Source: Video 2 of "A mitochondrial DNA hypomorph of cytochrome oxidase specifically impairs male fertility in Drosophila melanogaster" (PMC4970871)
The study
The authors isolate flies whose mitochondrial DNA carries one amino-acid change, G177S, in subunit II of cytochrome c oxidase (COII), part of the electron transport chain. They compare them with flies from the same w1118 stock carrying wildtype mitochondrial DNA, in a range of male and female traits.

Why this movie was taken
It is the mutant sample in a sperm assay; Video 1 is the wildtype counterpart. The male was raised at 29°C, used as a sensitised condition. Sperm were pushed out of an unfixed seminal vesicle (the storage organ for mature sperm) with a tungsten needle, into PBS with two dyes, and filmed at once on a confocal microscope with a resonant scanner. Green: Mitotracker Green, a mitochondrial dye independent of membrane potential. Red: Mitotracker CMXRos, a mitochondrial dye dependent on membrane potential. Single two-colour panel; the clock runs from 0 to about 7 s; scale bar 25 µm. The iSkysoft logo is a software watermark. No genotype is printed in the frames.

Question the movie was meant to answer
Do sperm from COII G177S males move, how much, and how does each one stain with the two dyes?

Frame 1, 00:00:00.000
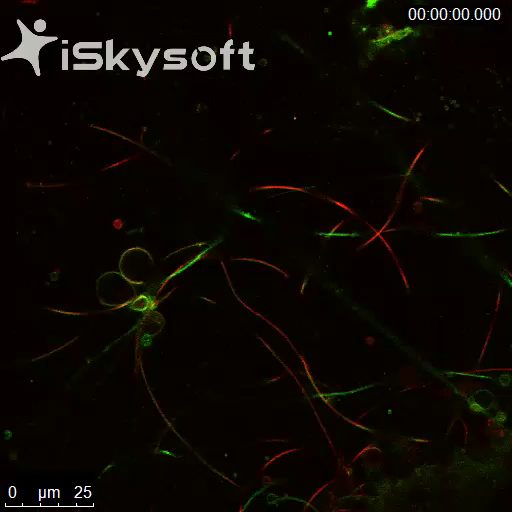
The filmed cells are mature Drosophila sperm, known from other work to be nearly 2 mm long, so this roughly 145 µm field holds only stretches of tail, and the short pieces are probably parts of longer cells passing through the focal plane. In each tail an axoneme, whose dyneins burn ATP to bend it, runs beside two mitochondrial derivatives along most of the cell. COII carries electrons from cytochrome c into complex IV, which pumps protons and helps build the membrane potential; G177S could weaken this step, more so at 29°C. Mitotracker Green marks mitochondrial material whatever its potential, while CMXRos should accumulate where potential persists, so their balance can be compared with movement.

The tails are dispersed, gently curved and strikingly mixed in staining. Some, including the crossing pair, are dominated by CMXRos, suggesting polarised mitochondria; others carry almost only Mitotracker Green, suggesting low potential; several carry both. Uneven dye entry or damage during release could also contribute. The balance also varies along some tails, so segments cannot be counted as separate cells. Several tails converge on a knot with thin-rimmed rings, perhaps coiled tails or membrane vesicles. One frame cannot show whether any sperm is beating.

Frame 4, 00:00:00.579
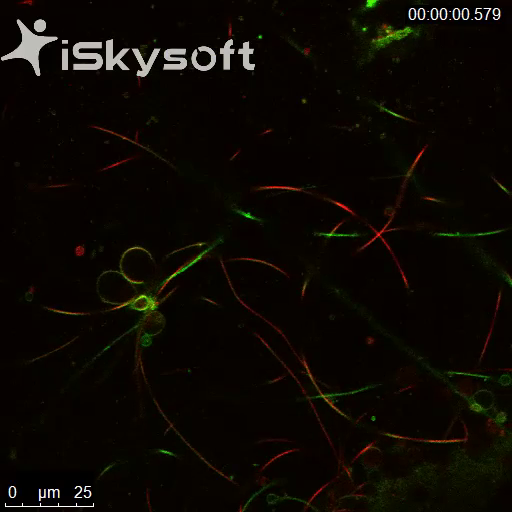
Most of these tails are not beating visibly. Over 0.58 s the crossing CMXRos-dominated pair, the Mitotracker Green-dominated stretches and the tails at the knot keep nearly the same curves. The medium is moving, though: a round CMXRos-positive body drifts about 13 µm past the knot and other small particles drift the same general way, so their travel reflects flow and is not swimming. The tails are probably held by contact with the glass or by their unseen lengths.

The best candidate for activity is the long tail near the tissue mass. A section about 13-20 µm long is out of focus, and it sits at a different place along the tail in each frame: its near edge shifts by roughly 5-14 µm between frames while the tail keeps the same line. Dynein-driven bending could carry a section in and out of the thin focal plane, but flow could also rock the tail. In other work sperm from the seminal vesicle beat at about 6-12 Hz (PMC5765343, PMC10786823), so frames 0.19 s apart would undersample such a beat.

Staining does not visibly shift. CMXRos-rich tails that stay still suggest that retained potential does not guarantee movement: the axoneme also needs ATP, intact dynein and activating signals.

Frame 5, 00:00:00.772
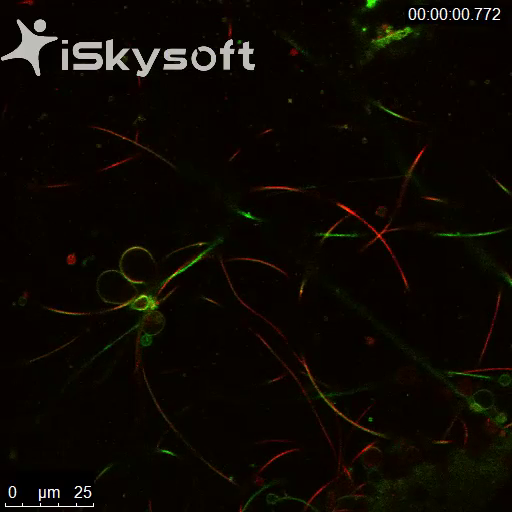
Several tails shift through depth while most of their neighbours hold still, so the movement is local and not a change of focus across the field. In the long mixed-stained tail near the tissue mass, the out-of-focus section moves about 11-14 µm outward and keeps a similar length, so the stretch just before it comes into focus as the far stretch drops out. That fits a bend moving along the axoneme better than a simple tilt.

The CMXRos-dominated pair also starts to shift: one tail dims in mid-arc and brightens just short of the crossing, while its partner dims beyond the crossing. The Mitotracker Green-dominated tail crossing the mixed one fades with little change of course. Because that dye does not depend on potential, and 0.19 s is very short for dye loss, this is best read as leaving the focal plane. A CMXRos-rich tail beside the ringed bodies appears just as fast, probably by entering the plane and not by repolarising.

The shifting tails span all three staining patterns, so staining does not yet separate movers from still tails. Flow persists: the round CMXRos-positive body drifts another 3.5 µm or so.

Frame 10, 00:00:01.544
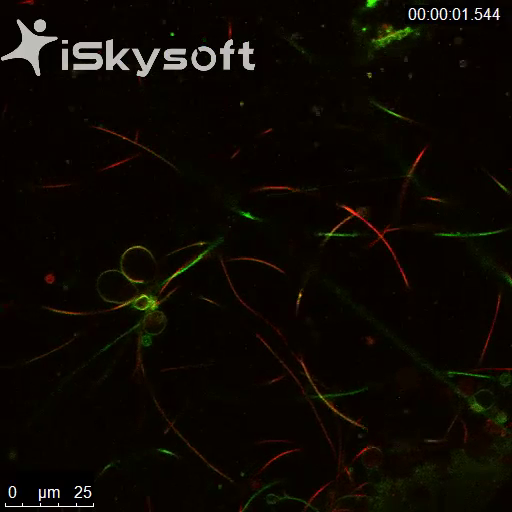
The long mixed-stained tail near the tissue mass keeps bending in depth. Its out-of-focus section lies nearer in at 0.97 s, about 14-18 µm further out by 1.16-1.35 s, and about 12 µm back in by 1.54 s, staying roughly 11-19 µm long. A section that shifts as a unit favours a dynein-driven bend over a tail rocking as a whole, although a faster beat would be aliased at this sampling. The Mitotracker Green-dominated tail crossing it returns by 0.97 s and then stays in focus, which supports the earlier reading that it left focus and did not lose dye, but gives no clear sign that it alternates with the mixed tail.

The CMXRos-dominated pair completes a slow change in depth. By 1.54 s one tail has lost its mid-arc and is bright just short of the crossing, its partner has faded beyond the crossing, and the mixed-stained arc beside them has come up. A ringed round body drifts up to the pair over the same time, so the flow around it could be pushing these tails.

The CMXRos-positive body beyond the knot slows to about 10 µm/s, but particles elsewhere do not slow. Most other tails hold their curves, with no clear change in staining balance.

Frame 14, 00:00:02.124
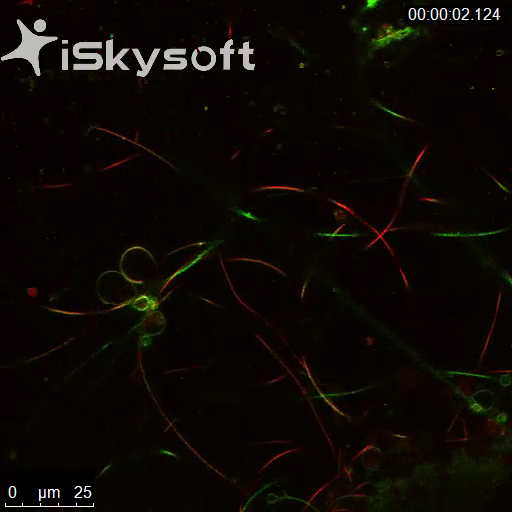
The CMXRos-dominated pair swings back. Its change in depth peaks at 1.74 s, with one tail dark in mid-arc, its partner faint beyond the crossing and the mixed-stained arc beside them lit further down. By 2.12 s the mid-arc has largely refilled, the partner is bright again and the arc has lost its middle. The tails therefore moved and returned over about 1.3 s with no lasting CMXRos loss. The ringed body passes across them in this time, so drag from it remains a good rival to dynein-driven bending for this particular swing.

In the long mixed-stained tail near the tissue mass, the out-of-focus section shifts faster: it lies near in at 1.74 s, about 14 µm further out at 1.93 s and near in again at 2.12 s, each time some 13-16 µm long. At 1.74 s a second gap lies beyond it, about 20 µm or more away, as successive bends along one axoneme could produce. The crossing Mitotracker Green-dominated tail fades briefly at 1.93 s, when the mixed tail is in focus furthest out, so contact is possible.

Particles still drift at about 15 µm/s. No tail visibly advances, and staining gives no sign of a real change in mitochondrial potential.

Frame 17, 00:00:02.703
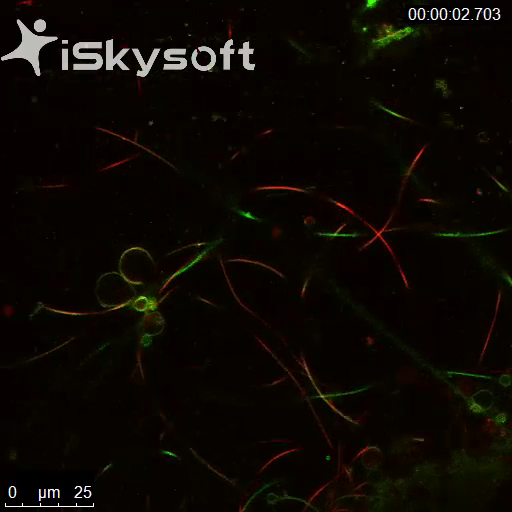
In the long mixed-stained tail near the tissue mass, the out-of-focus section moves outward again. The focused stretch reaches about 12 µm further along by 2.51 s, leaving only a gap of about 10 µm before the far piece on the same smooth line, then draws back by about 17 µm at 2.70 s. Near and far parts are therefore probably one cell, and both edges of the gap move together, as a bend carried along an axoneme would make them. The crossing Mitotracker Green-dominated tail stays in focus throughout, so it need not follow each shift.

The long tail descending from the knot loses most of its length at 2.32 s, regains it at 2.51 s, then shows only its ends and scraps between, on the same path. It could be going in and out of the focal plane, but it is faint enough that video compression could remove parts of it, so this is weak evidence of movement.

Flow remains a rival cause: two round bodies each drift about 9 µm in 0.58 s. The CMXRos-dominated pair barely changes, and most tails hold their curves across all staining patterns.

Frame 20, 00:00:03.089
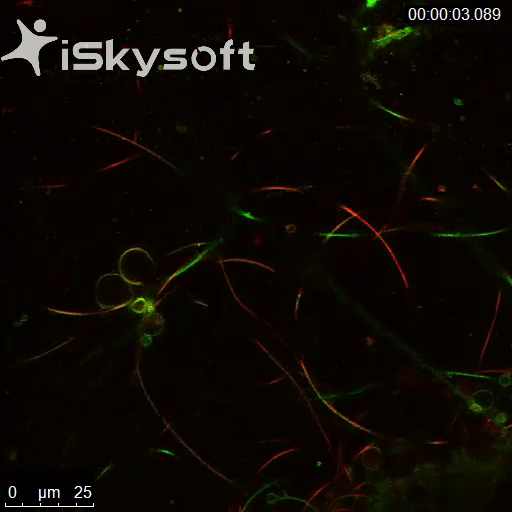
The crossing CMXRos-dominated pair changes depth again, this time abruptly. It holds through 2.90 s; by 3.09 s one tail has lost the middle of its arc and brightened just short of the crossing, its partner has lost the stretch beyond the crossing, and the mixed-stained arc beside them has come up. This repeats the 1.74 s state, but in under 0.2 s and with no round body against the pair, so passing debris cannot be the whole cause. The Mitotracker Green-dominated stretch crossing them stays in focus, so the shift is local, and adjacent stretches stay CMXRos-positive, which argues against depolarisation.

The short arched tail between the knot and the pair slides in focus toward the knot: its far end retreats from about 17 to 10 µm along the same line, probably by tilting out of the plane. Round bodies drift nearby, so flow could be pressing on it.

Near the tissue mass, the mixed-stained tail's focused stretch reaches about 14 µm further out by 2.90 s and draws back about 9 µm by 3.09 s, its gap again moving as a unit. Such repeated shifts on steady, one-way flow favour dynein-driven bending, though unseen beating neighbours could pull on these tails. No tail visibly advances.

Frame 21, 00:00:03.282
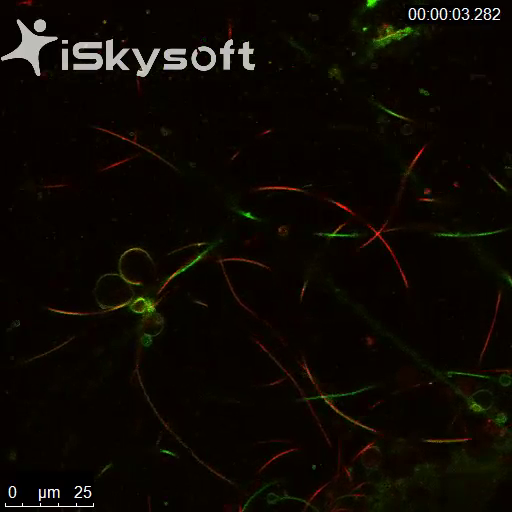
The crossing CMXRos-dominated pair returns within 0.19 s to the shape it held before 3.09 s. One tail refills the middle of its arc and dims again just short of the crossing, where it was also dim from 0 to 0.58 s and at 2.9 s; its partner regains the stretch beyond the crossing, and the mixed-stained arc dims. These tails therefore flick between two states rather than carrying a bend onward to a new place, although a beat faster than the sampling could look the same. Because partner and arc change in the same interval, one moving cell may be shifting the others by contact.

The short arched tail nearer the knot remains drawn back to about half its earlier focused length.

Near the tissue mass, the crossing Mitotracker Green-dominated tail strengthens, and the far stretch of the mixed tail lengthens to over 10 µm, probably as both enter focus.

Particles drift only a few micrometres or less, all much the same way, so no surge of flow accompanies the pair's reversal. That modestly favours active bending somewhere in this group. Most tails still hold their curves.

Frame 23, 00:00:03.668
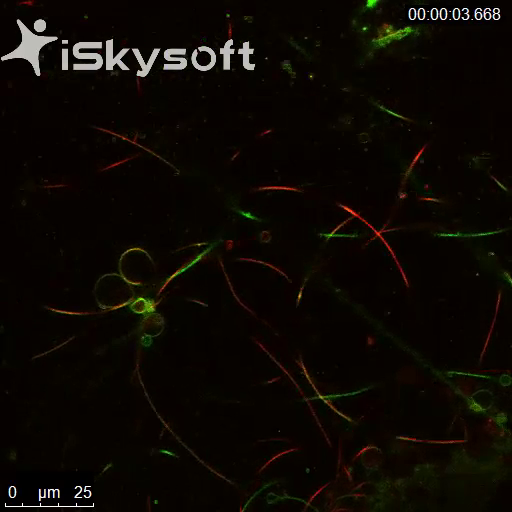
The crossing CMXRos-dominated pair flicks back to its 3.09 s state. It holds through 3.48 s, then by 3.67 s one tail loses its mid-arc and brightens short of the crossing, its partner weakens beyond the crossing, and the mixed-stained arc regains its upper part. The same sections exchange each time, so these tails seem to move between two depths, though a faster travelling beat sampled every 0.19 s could look the same.

The short arched tail nearer the knot also springs back: at 3.48 s only its far third is in focus, and by 3.67 s nearly its full length has returned. Its slow retreat and quick recovery, as round bodies drift close by, fit a slack tail pushed and released by flow, although a bend of its own is possible.

In the mixed-stained tail near the tissue mass, the out-of-focus section moves about 8 µm inward, so the near stretch draws back while some 20 µm of far stretch comes into view. That far stretch looks richer in CMXRos, probably because staining differs along the cell and not because potential rose.

Particles drift about 2-8 µm one way while the pair reverses. No tail visibly advances and most hold their curves.

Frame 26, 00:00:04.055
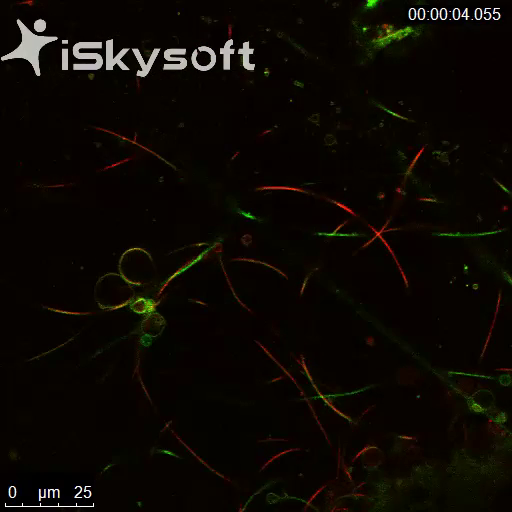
The crossing CMXRos-dominated pair moves back again, this time through an intermediate stage. By 3.86 s one tail's mid-arc has partly refilled and its partner has regained much of the stretch beyond the crossing. By 4.06 s the arc is continuous, the section just short of the crossing has dimmed as it did at 3.28 s, and the mixed-stained arc beside the pair stays short. The pair is therefore back in its more usual state, which fits a repeated local tilt or bend better than a bend that travels away.

In the mixed-stained tail near the tissue mass, the out-of-focus section moves about 13 µm outward by 3.86 s and returns by 4.06 s, keeping a length of 12-15 µm. The tail never shows as one unbroken line, but both parts lie on one smooth curve, and CMXRos balance probably varies along this one cell. A gap of fixed length that slides out and back points to bending of the tail itself.

Round bodies and particles drift one way, mostly about 3-10 µm, while the pair reverses again. Steady flow alone explains that poorly, but dynein-driven bending and tugging by unseen neighbours both remain possible. No tail visibly advances.

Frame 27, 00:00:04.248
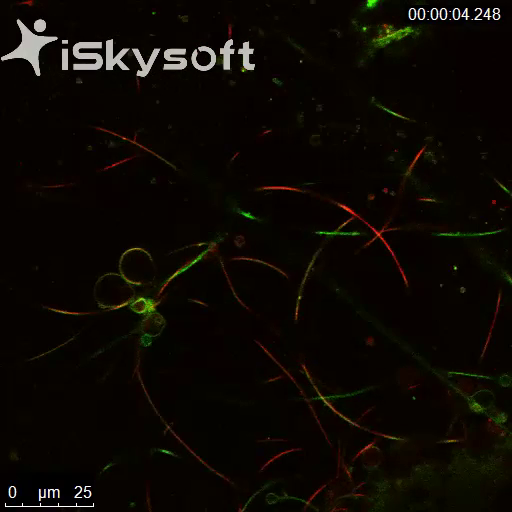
Two neighbouring groups of tails change depth together in this 0.19 s. The mixed-stained arc beside the crossing pair regains its middle and reaches about 34 µm down its length, and the CMXRos-dominated pair makes a partial form of its usual exchange: one tail dims somewhat in mid-arc and brightens just short of the crossing, while its partner weakens by about a quarter beyond the crossing. The arc and pair thus shift in the same sense but by different amounts, as tails touching at a crossing could when one of them bends.

The mixed-stained tail near the tissue mass extends in focus by about 15 µm, taking the place of the short far piece, while another piece appears beyond. Its out-of-focus section has moved outward by that distance without changing length much. A dynein-driven bend carried along the axoneme would do this; the whole tail flattening into the plane would be expected to close the gap instead. The faint tail descending from the knot also refills its gap.

Particles drift about 1-7 µm, as fast as before, so flow is still present. No tail visibly advances, and most neighbours hold still.

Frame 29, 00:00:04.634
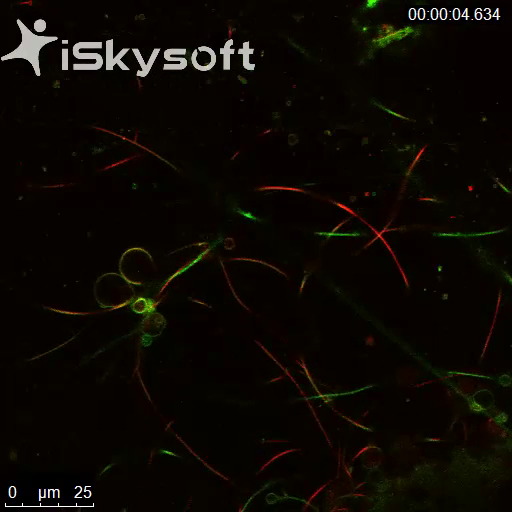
The mixed-stained arc beside the crossing pair bends or tilts largely on its own here. It loses its middle and far tip by 4.44 s and stays that way at 4.63 s, while the CMXRos-dominated pair remains near the intermediate state it reached at 4.25 s. Arc and pair can therefore separate, so contact does not bind them as one unit.

In the mixed-stained tail near the tissue mass, the out-of-focus section shifts inward as a unit. It lies near the far end at 4.25 s and about 14 µm closer in at 4.44 s, while some 16-19 µm of far stretch comes into view. By 4.63 s the near stretch has also broken beyond the point where the Mitotracker Green-dominated tail crosses it, about 14 µm from the main gap, and the far piece has shrunk. Two gaps spaced along one tail fit successive bends on an axoneme, but an undersampled beat can appear to run backward, so direction is unsafe.

That crossing tail strengthens in focus meanwhile. Particles drift steadily, mostly about 2-8 µm, so flow still acts on these tails; no tail visibly advances.

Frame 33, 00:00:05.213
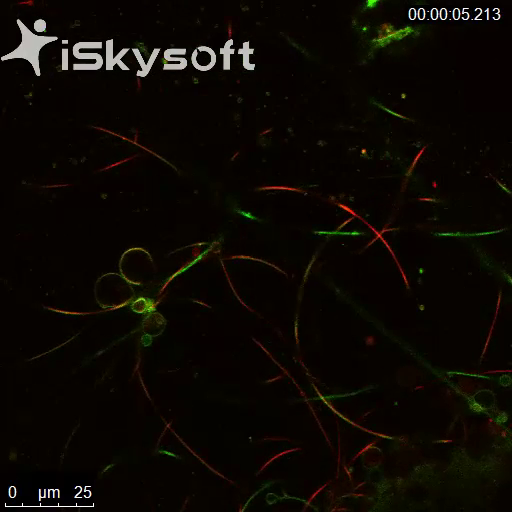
The mixed-stained arc beside the crossing pair may belong to the same sperm as the tail near the tissue mass. By 5.21 s their stretches nearly meet in a smooth curve about 80 µm long, plausible for a cell known to be nearly 2 mm long. As the arc comes into focus further down, the first 9 µm or so of the tissue-side stretch goes out of focus, as a bend passing along one cell could cause. The identity is not settled, however: at 0 s the CMXRos-rich tail descending from beside the knot ran into the same point, and its lower half has since left focus.

The joining is stepwise. The tissue-side stretch lengthens by 4.83 s and shortens by 5.02 s, as its out-of-focus section slides in and out, while the upper arc reaches about 7 µm further down; then both fill in. Dynein-driven bending would explain the sliding section; a slack tail settling into the focal plane explains it less well.

The crossing Mitotracker Green-dominated tail fades sharply at 4.83 s as the mixed tail lengthens past it, partly reviving mechanical coupling. Particles still drift, typically about 8 µm in this time; no tail visibly advances.

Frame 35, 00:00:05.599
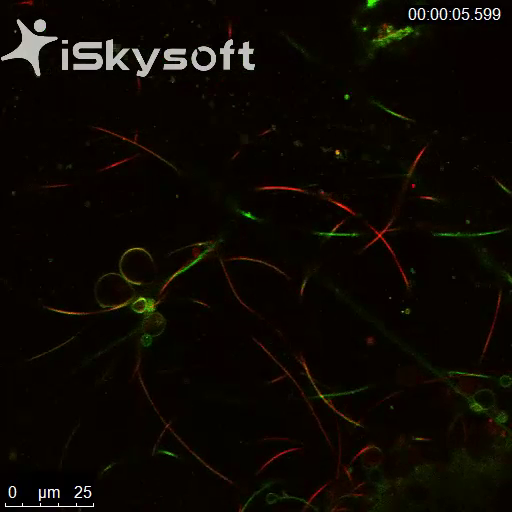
The long mixed-stained curve completed at 5.21 s breaks up again, so its tail was not settling into the focal plane. Its upper arc loses most of its middle by 5.41 s, while the tissue-side stretch persists and then retracts in focus by about 10 µm at 5.60 s. The out-of-focus section moves inward with it and keeps a length of about 15 µm, as at 4.44 s. Dynein-driven bending explains such a repeat well, though undersampling still makes its direction unsafe.

The CMXRos-dominated pair leaves its intermediate state in the same interval. One tail refills its mid-arc and dims just short of the crossing, and its partner strengthens beyond the crossing, which is the state the pair has held most often. CMXRos persists on both sides of the dim section, favouring local movement over lost potential. The arc drops out together with this return, which again allows contact between them.

The Mitotracker Green-dominated tail near the tissue is nearly lost at 5.41 s, while the mixed tail is in focus far out, and brightens as that tail retracts, also fitting contact. Particles drift one way by about 2-8 µm, so flow persists; no tail visibly advances.

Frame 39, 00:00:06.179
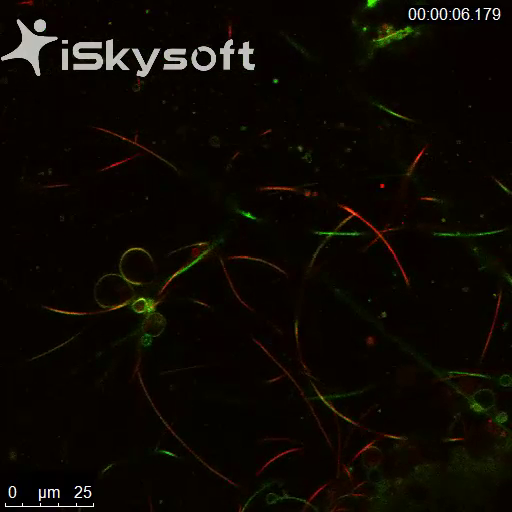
The long mixed-stained curve returns to the nearly joined shape it last showed at 5.21 s, which makes simple settling still less likely. Most tails hold through 5.79 s, apart from the tissue-side stretch reaching about 11 µm further out. By 5.99 s that stretch draws back by about 14 µm as the upper arc refills, and by 6.18 s it is out again and the two nearly meet in a curve of about 80 µm. The tissue-side gap has moved out, in and out in three successive frames while staying about 13-19 µm long, which fits an undersampled dynein-driven beat.

The CMXRos-dominated pair switches as the arc refills: one tail brightens near the crossing and loses its mid-arc, while its partner weakens beyond the crossing. This repeats the 1.74, 3.09 and 3.67 s states. The arc's upper end has risen at each of them, so one beating axoneme could be shifting its neighbours. The Mitotracker Green-dominated tail near the tissue dims as the mixed tail first extends but then barely changes, so that contact is less regular.

Particles drift about 2-14 µm one way, fastest away from the tissue, so flow persists. No tail visibly advances, and most hold their curves.

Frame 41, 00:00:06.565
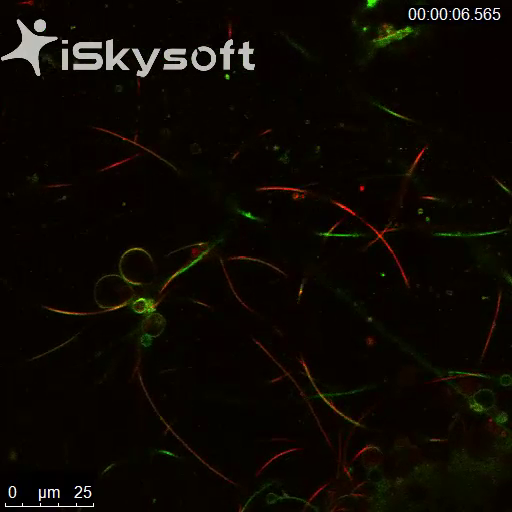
The long mixed-stained curve breaks up again, so its bending continues. By 6.37 s its upper arc is bright through the middle but ends about 8 µm short of where it reached at 6.18 s, while the out-of-focus section near the tissue sits about 18 µm closer in and some 25 µm of far stretch appears, partly interrupted. By 6.57 s the upper arc has lost its middle, the gap has shifted back outward and the far stretch is a short remnant. The gap keeps a length near 15-20 µm as it jumps, so an undersampled dynein-driven beat passing along the tail fits better than rocking of the whole tail.

A CMXRos-rich tail beside the ringed bodies near the tissue also shows new focused pieces by 6.57 s, where it had been out of focus for over a second. It is another probable mover.

The CMXRos-dominated pair holds through 6.37 s. Then one tail's mid-arc partly refills, it dims near the crossing, and its partner recovers only slightly, just as the mixed arc drops out. That repeated exchange again suggests contact with a bending cell.

Particles drift one way by about 2-8 µm, so flow still contributes. CMXRos shows no lasting loss, and no tail visibly advances.

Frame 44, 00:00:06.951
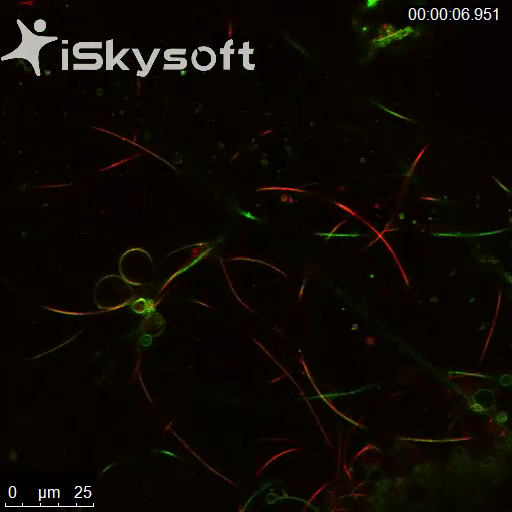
The long mixed-stained tail bends again. By 6.76 s its tissue-side stretch reaches about 13 µm further out, leaving a gap of about 13 µm before the far remnant; by 6.95 s the gap lies as far back in, still about 12 µm long, with some 20 µm of far stretch in view. The upper arc still lacks its middle. The Mitotracker Green-dominated tail crossing it hardly changes, so contact need not follow each shift.

The CMXRos-dominated pair changes only slightly, so its movement pauses while the mixed tail's continues. The CMXRos-rich tail beside the ringed bodies keeps its new focused pieces at 6.76 s and loses part of them by 6.95 s. Particles still drift one way, about 3-8 µm.

Over nearly 7 s, the tail near the tissue carries a roughly 15 µm out-of-focus section to and fro without changing its line, which is best read as dynein-driven bending in depth, sampled too slowly to give its rate. A few others shift, none visibly advances and most hold their curves. Still tails include CMXRos-rich cells, so lost potential alone cannot explain the low movement; attributing it to G177S needs replicate wildtype and mutant males.

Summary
*Drosophila* sperm are moved by axonemal dyneins that burn ATP, beside two mitochondrial derivatives running along most of the tail. COII helps build the membrane potential that CMXRos reports; Mitotracker Green marks mitochondria regardless of it. From 0 s the tails are mixed in staining, from CMXRos-rich to Mitotracker Green-dominated, and this barely changes over 7 s. Most tails hold their curves and none visibly advances.

A few tails move in depth. In the mixed-stained tail near the tissue, an out-of-focus section about 15 µm long changes place by up to 20 µm between frames, both its edges moving together (for example 4.06, 4.25 and 4.44 s). That fits a bend travelling along a beating axoneme. In other work sperm from the seminal vesicle beat at about 6-12 Hz (PMC5765343, PMC10786823), so frames 0.19 s apart cannot give its rate or direction. The crossing CMXRos-rich pair switches between two states: slowly from 0.77 to 1.74 s and back by 2.12 s, then at 3.09, 3.67 and 5.98-6.37 s. Particles drift one way throughout, at about 6 µm/s toward the tissue and 20 µm/s away from it.

Whether the tissue-side stretch continues into the mixed arc (5.21, 6.18 s) or into the CMXRos-rich tail descending from beside the knot (0 s) is unsettled, so an 80 µm single sperm is only one possibility.

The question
Mostly. Movement: most visible tails are still (compare 0, 3.67 and 6.95 s). About 87% of the sharp, bright signal is still in place after 2.9 s, against about 38% in the wildtype Video 1, where tails shift over much of the field. The mutant figure includes stationary rings and debris, and this is one field per genotype. At least one tail probably beats, a few others shift, and none progresses. Whole sperm are never in view, so no motile fraction can be given.

Staining: CMXRos-rich, Mitotracker Green-dominated and mixed tails are all visible from 0 s. Still tails occur in all three groups. The clearest mover is mixed; CMXRos-rich tails (the pair, and one beside the ringed bodies near the tissue) also shift; the Mitotracker Green-dominated tail near the tissue shows only focus changes that contact could cause. The Video 1 legend says CMXRos prefers motile sperm, yet here many CMXRos-rich tails stay still. Potential is therefore not enough for movement, and other work finds *Drosophila* sperm strongly glycolytic (PMC6925207), so ATP need not follow potential closely. An effect of G177S fits the comparison but needs replicate males.

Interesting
1. One tail away from the knot is CMXRos-rich at one end and carries relatively more Mitotracker Green at the other (3.67, 5.21, 6.95 s). Potential could vary within one cell; focal depth, uneven dye entry or interaction between the dyes could mimic this. Moderate confidence in the gradient, low in its cause. Test with z-stacks, single-dye controls and an uncoupler.

2. Thin-rimmed rings about 10 µm across stay attached to the knot throughout, their rims carrying both dyes. They could be coiled tails or swollen membranes, perhaps release damage or osmotic stress. Confident they persist; unsure what they are. Test with axonemal tubulin and membrane labels, gentler dissection and different osmolarities.

3. The CMXRos-rich pair and the upper end of the neighbouring mixed arc usually change together, though the arc dropped out alone at 4.44 s. One beating cell may move its neighbours through contact; a passing round body could have helped at 1.54-1.93 s but not at 3.09 s. Moderate confidence in the link, low in which cell drives it. Test with fast volumetric imaging, flow-free chambers, isolated sperm and a dynein inhibitor.

